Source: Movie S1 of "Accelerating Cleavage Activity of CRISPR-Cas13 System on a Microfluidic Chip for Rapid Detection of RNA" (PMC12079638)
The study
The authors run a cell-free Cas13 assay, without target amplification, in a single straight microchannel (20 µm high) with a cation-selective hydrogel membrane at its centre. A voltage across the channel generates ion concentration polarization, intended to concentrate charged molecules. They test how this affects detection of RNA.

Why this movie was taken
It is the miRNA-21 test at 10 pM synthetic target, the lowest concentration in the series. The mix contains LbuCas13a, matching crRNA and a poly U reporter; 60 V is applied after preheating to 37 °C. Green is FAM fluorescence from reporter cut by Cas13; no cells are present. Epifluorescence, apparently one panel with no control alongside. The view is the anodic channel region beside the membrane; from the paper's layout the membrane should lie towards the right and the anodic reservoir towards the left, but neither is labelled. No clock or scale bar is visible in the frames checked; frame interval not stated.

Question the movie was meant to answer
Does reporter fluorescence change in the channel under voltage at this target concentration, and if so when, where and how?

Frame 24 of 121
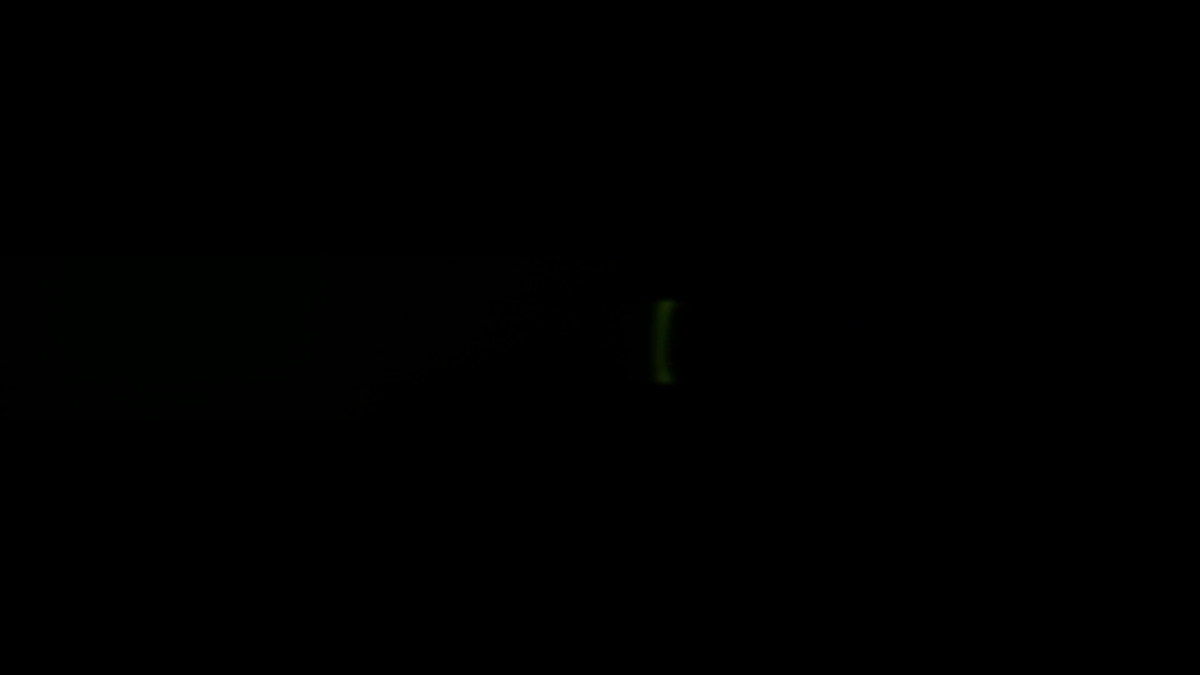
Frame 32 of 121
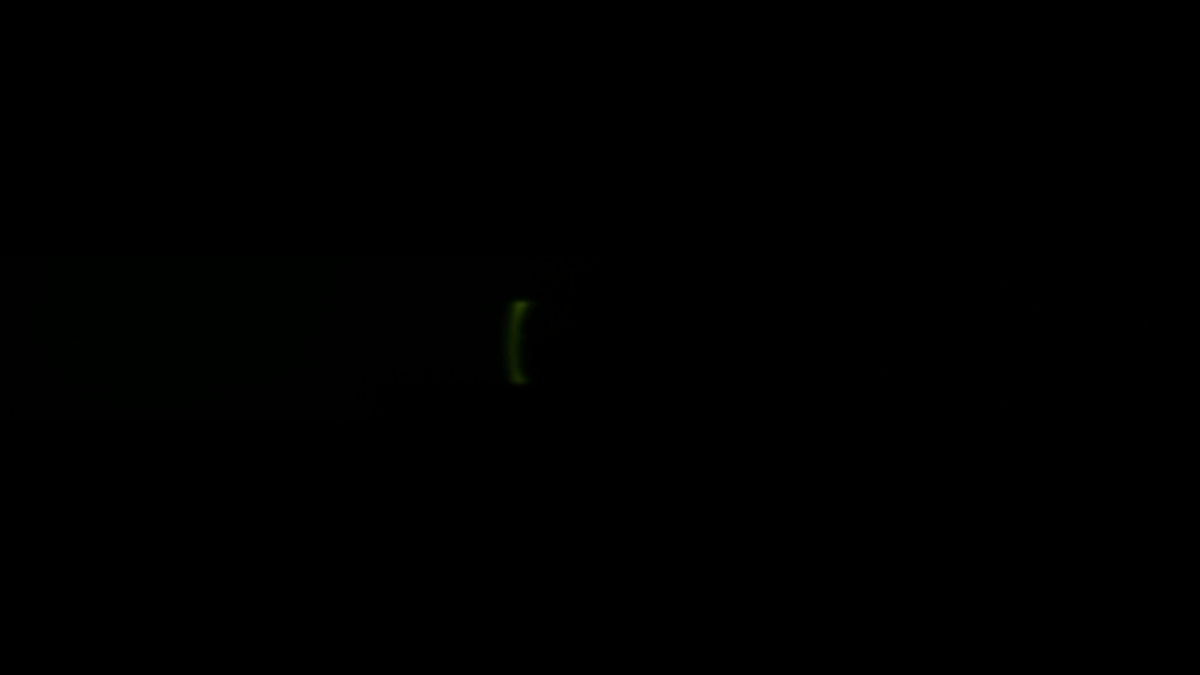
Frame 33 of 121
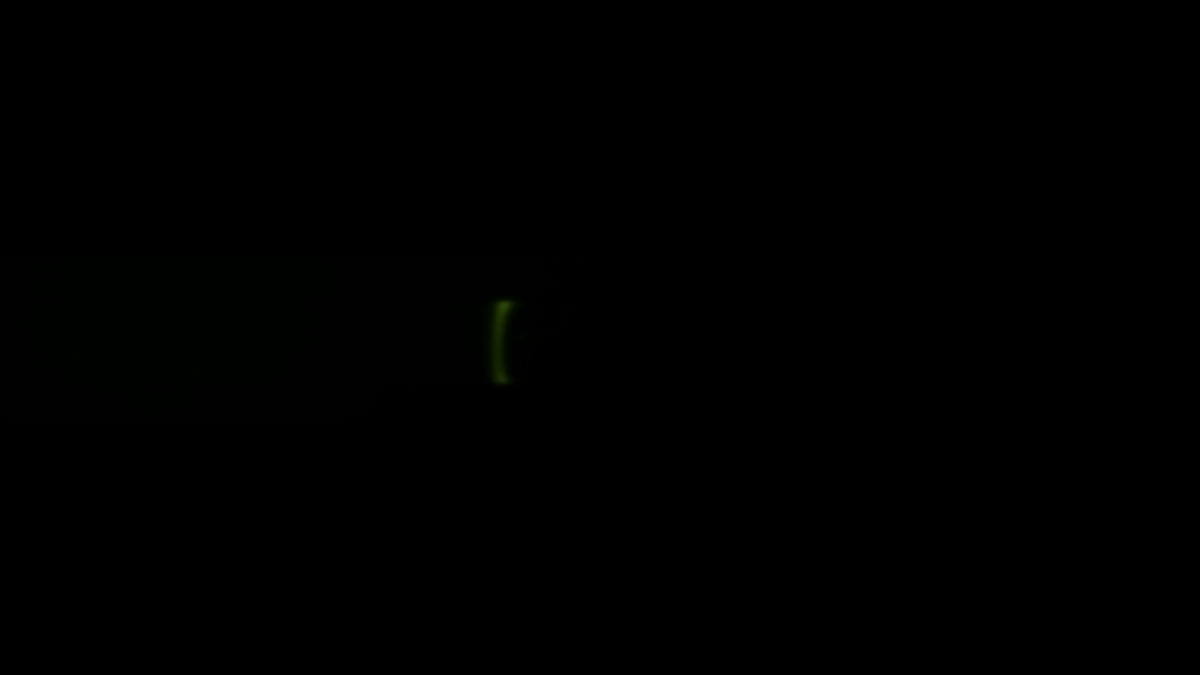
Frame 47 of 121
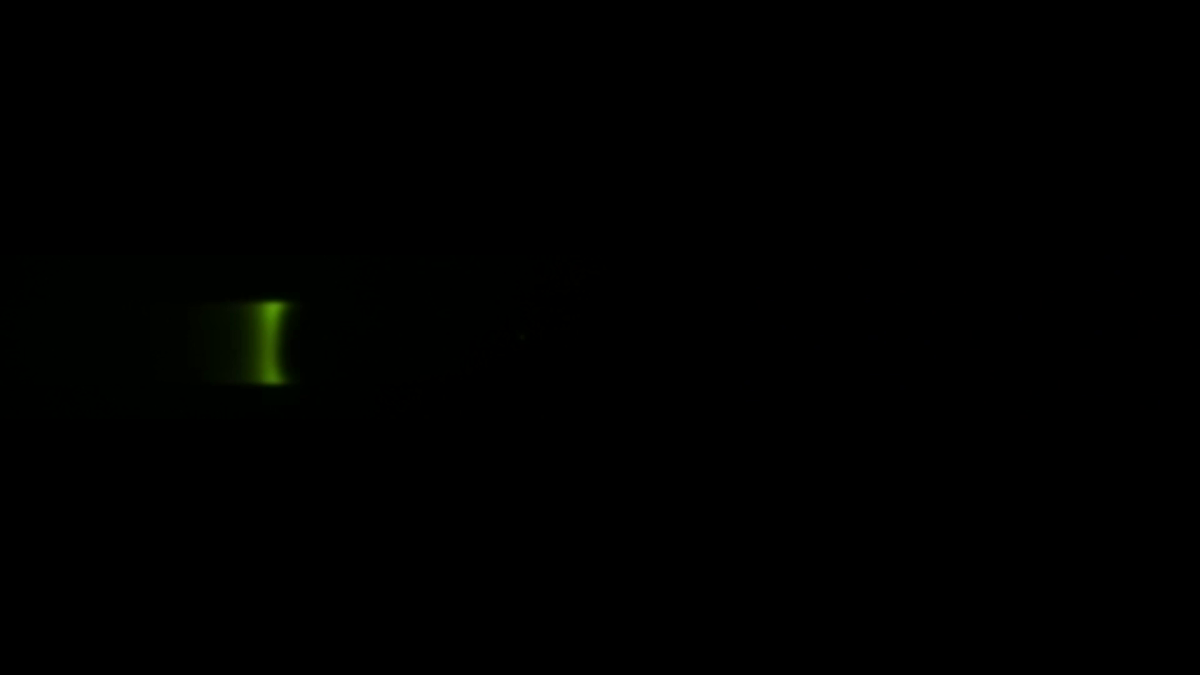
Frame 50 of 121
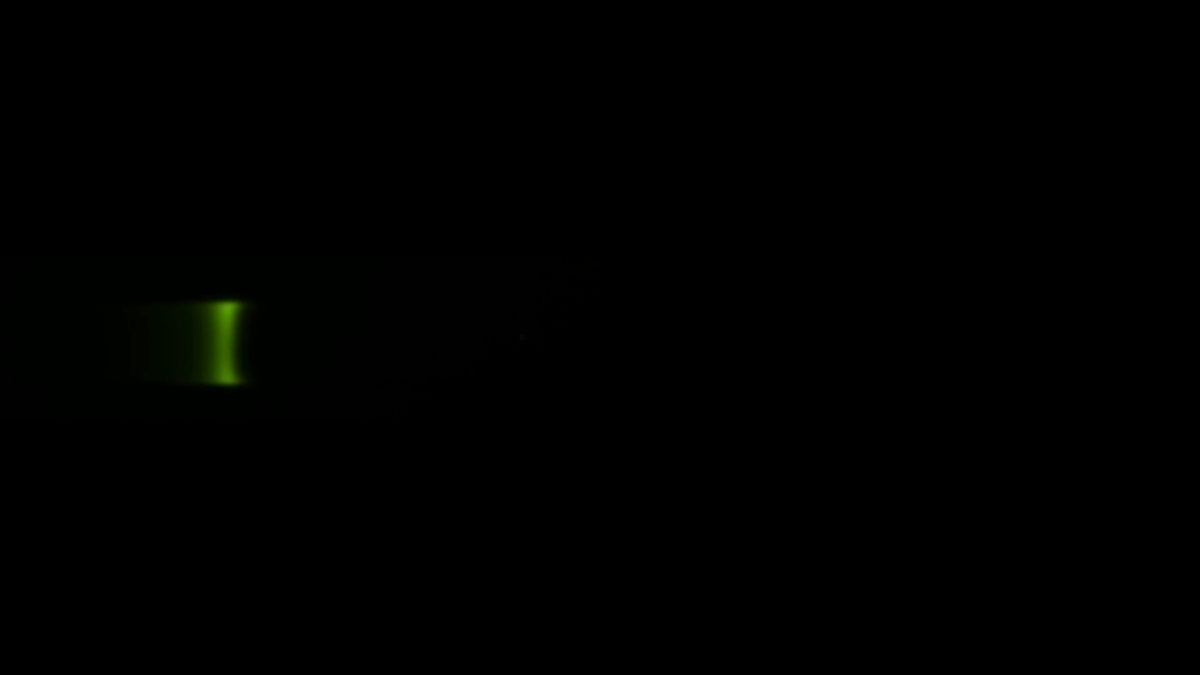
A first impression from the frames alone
Steep FAM gain switches on within a few frames without any gain in front speed, then levels off. Seen: plug FAM is almost flat before about frame 31, rises sharply from 32 to 33, and reaches more than four times its frame-33 total by 47, while the plug advances at nearly the same or slightly lower speed. The background around the channel does not change with it. Inference: uniform sweeping should give gain in proportion to distance, so something switched. Local Cas13 cutting after target, enzyme and reporter become concentrated is attractive, and reporter depletion could cause the levelling. Arrival of a richer solution pocket, stronger delivery, dequenching, pH or camera nonlinearity remain. Stage return supports a real gain: with the plug near the same place in the view, frame 82 is about 4.6 times frame 33.

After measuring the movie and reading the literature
Glow jump recurs where target is virtually absent
The glowing band in this RNA test does brighten abruptly about 1.4 mm from the membrane, but a similar jump occurs at nearly the same place in one of the two other runs, which should contain almost no target RNA, so the jump alone is not evidence that target has switched the enzyme on.

The decisive controls, no target, no Cas13 and pre-cut FAM, are not available as movies, so the cause of the step is untested. What can be tested is whether it needs target.

The movie follows a glowing plug of FAM pushed away from a cation-selective membrane as the ion depletion zone grows. The first reader saw it brighten suddenly while its speed hardly changed, and favoured local Cas13 cutting followed by reporter exhaustion.

The brightening is real. The summed plug signal creeps up until frame 32.3 and then climbs 15 times faster. Light beside the channel stays steady and nothing saturates. At the same place in the view the plug is 4.7 times brighter at frame 82 than at frame 33. The plug widens from 15 to about 23 px and a tail grows on its anode side. The levelling is temporary: the total falls between frames 69 and 89, then reaches its highest value at the end.

A similar step appears in 1 of the 2 other movies. S2 tests 1 copy of SARS-CoV-2 RNA per microlitre, so the channel swept before its step should hold about 0.006 copies. Its signal still bends from 116 to 8,132 units per frame, at x 490 against 510 in S1, at frame 24.6 against 32.3. S3, with less target, has no step there. A camera-fixed illumination edge was tested because a faint background fades out near that position; later crossings show no step.

Reporter exhaustion is unlikely: the signal resumes, and 10^5 pM runs reach about ten times the 10 pM intensity with the same reporter. The no-target control in Fig S4B also rises and flattens by about 45 s, and nearly equals 10 pM at 30 s.

My reading, at about 60%, is a change in how already fluorescent dye is delivered or stacked. Several measurements do not help it. S3 lacks the step. The front slows five frames after the step in S1 but two before it in S2. S2's plug also spreads toward the membrane, unlike S1's. Averaged traces rise earlier with more target, so target-made product matters at higher doses. Black clipping hides the bulk solution.

The paper plots the averaged 10 pM rise and plateau (Fig S5A); the legend describes gradual widening. I found no mention of the step or its position. Fig 3 was read by caption only. The nearest paper opened, PMC6050343, already says that free FAM raises the no-enzyme control and that stacking and turnover are mixed. What remains new is a step at a similar place in two of three runs: a caution for early readings at low target.

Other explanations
1. Target-activated Cas13 cutting switches on at a concentration threshold: about 20% for S1. For: dose raises and advances the averaged signal (Fig S4B); at 10 pM roughly 7,000-35,000 copies lie in the swept length; S1 could differ from S2 in cause. Against: a similar step in S2 with virtually no target. 
2. Target-independent cutting or de-quenching in the enriched plug (Cas13 background, residual RNase, quencher loss, pH): about 13%. For: control plugs glow. Against: a threshold would have to be met at nearly the same place although plug sums just before it were about 46,000 (S1) and 5,000 (S2), in display units that may differ between movies. 
3. Camera gain, exposure, saturation or black clipping: about 2%. Off-channel light in S1 is steady and unsaturated; a fixed black offset cannot bend a flat line. In S2 the off-channel level is clipped to zero, so gain cannot be checked there. 
4. Camera-fixed illumination edge near x 500: about 3%. Later crossings in S1 and S2 show no such step, and S3's first crossing shows none (1.06). 
5. A local channel feature: about 2%. A stuck speck at x 522, y 335 becomes visible as the plug passes in S1, near the break; I did not search S2 for one systematically. 
6. Reporter depletion as cause of the levelling (a separate question): about 3%. Against: signal later rises to 613k, and 10^5 pM reaches roughly ten times the 10 pM intensity with the same 400 nM reporter.

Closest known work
Nearest opened: PMC6050343 (passages on plugs and controls), an ICP-accelerated MMP-9 assay. Same: its negative control also rises because free 5-FAM in the reagent is concentrated, and it states that the final signal mixes enzyme turnover with concentrated product and that preconcentration is nonlinear. Left as new: only an abrupt early step at a similar distance from the membrane in two runs with very different target amounts. 
PMC12079638 (source, opened): same experiment; reports averaged rise and plateau and attributes signal to cleavage plus product stacking; no step or position is discussed in what I read. 
PMC5739909 (opened, keyword search gave no match): ICP force-field model; not informative on the step. 
PMC7703567 (not opened): electric-field CRISPR-Cas12 assay. PMC9506297 (not opened): ICP enrichment of PCR product. 
Six searches returned no title or opening describing a position-linked step; they cover open titles and abstracts only.

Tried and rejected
Gain, exposure and saturation in S1: rejected. Camera-fixed illumination edge: suspected because the S1 background fades out near x 490-550 and the step lies there in both movies; rejected because later passes have no step. A richer solution already visible as that background: rejected, because it stays fixed to the camera during stage moves. Reporter depletion: rejected. First script failed on an empty mask and was rerun; S3 tracking before frame 23 follows a fixed blob and was ignored. Tests against my reading: S3 lacks the step; speed breaks do not line up with signal breaks; peak-pixel breaks are less sharp (frame 30.7, x 540; frame 23.0, x 524). Position against time as the trigger cannot be settled with two runs.

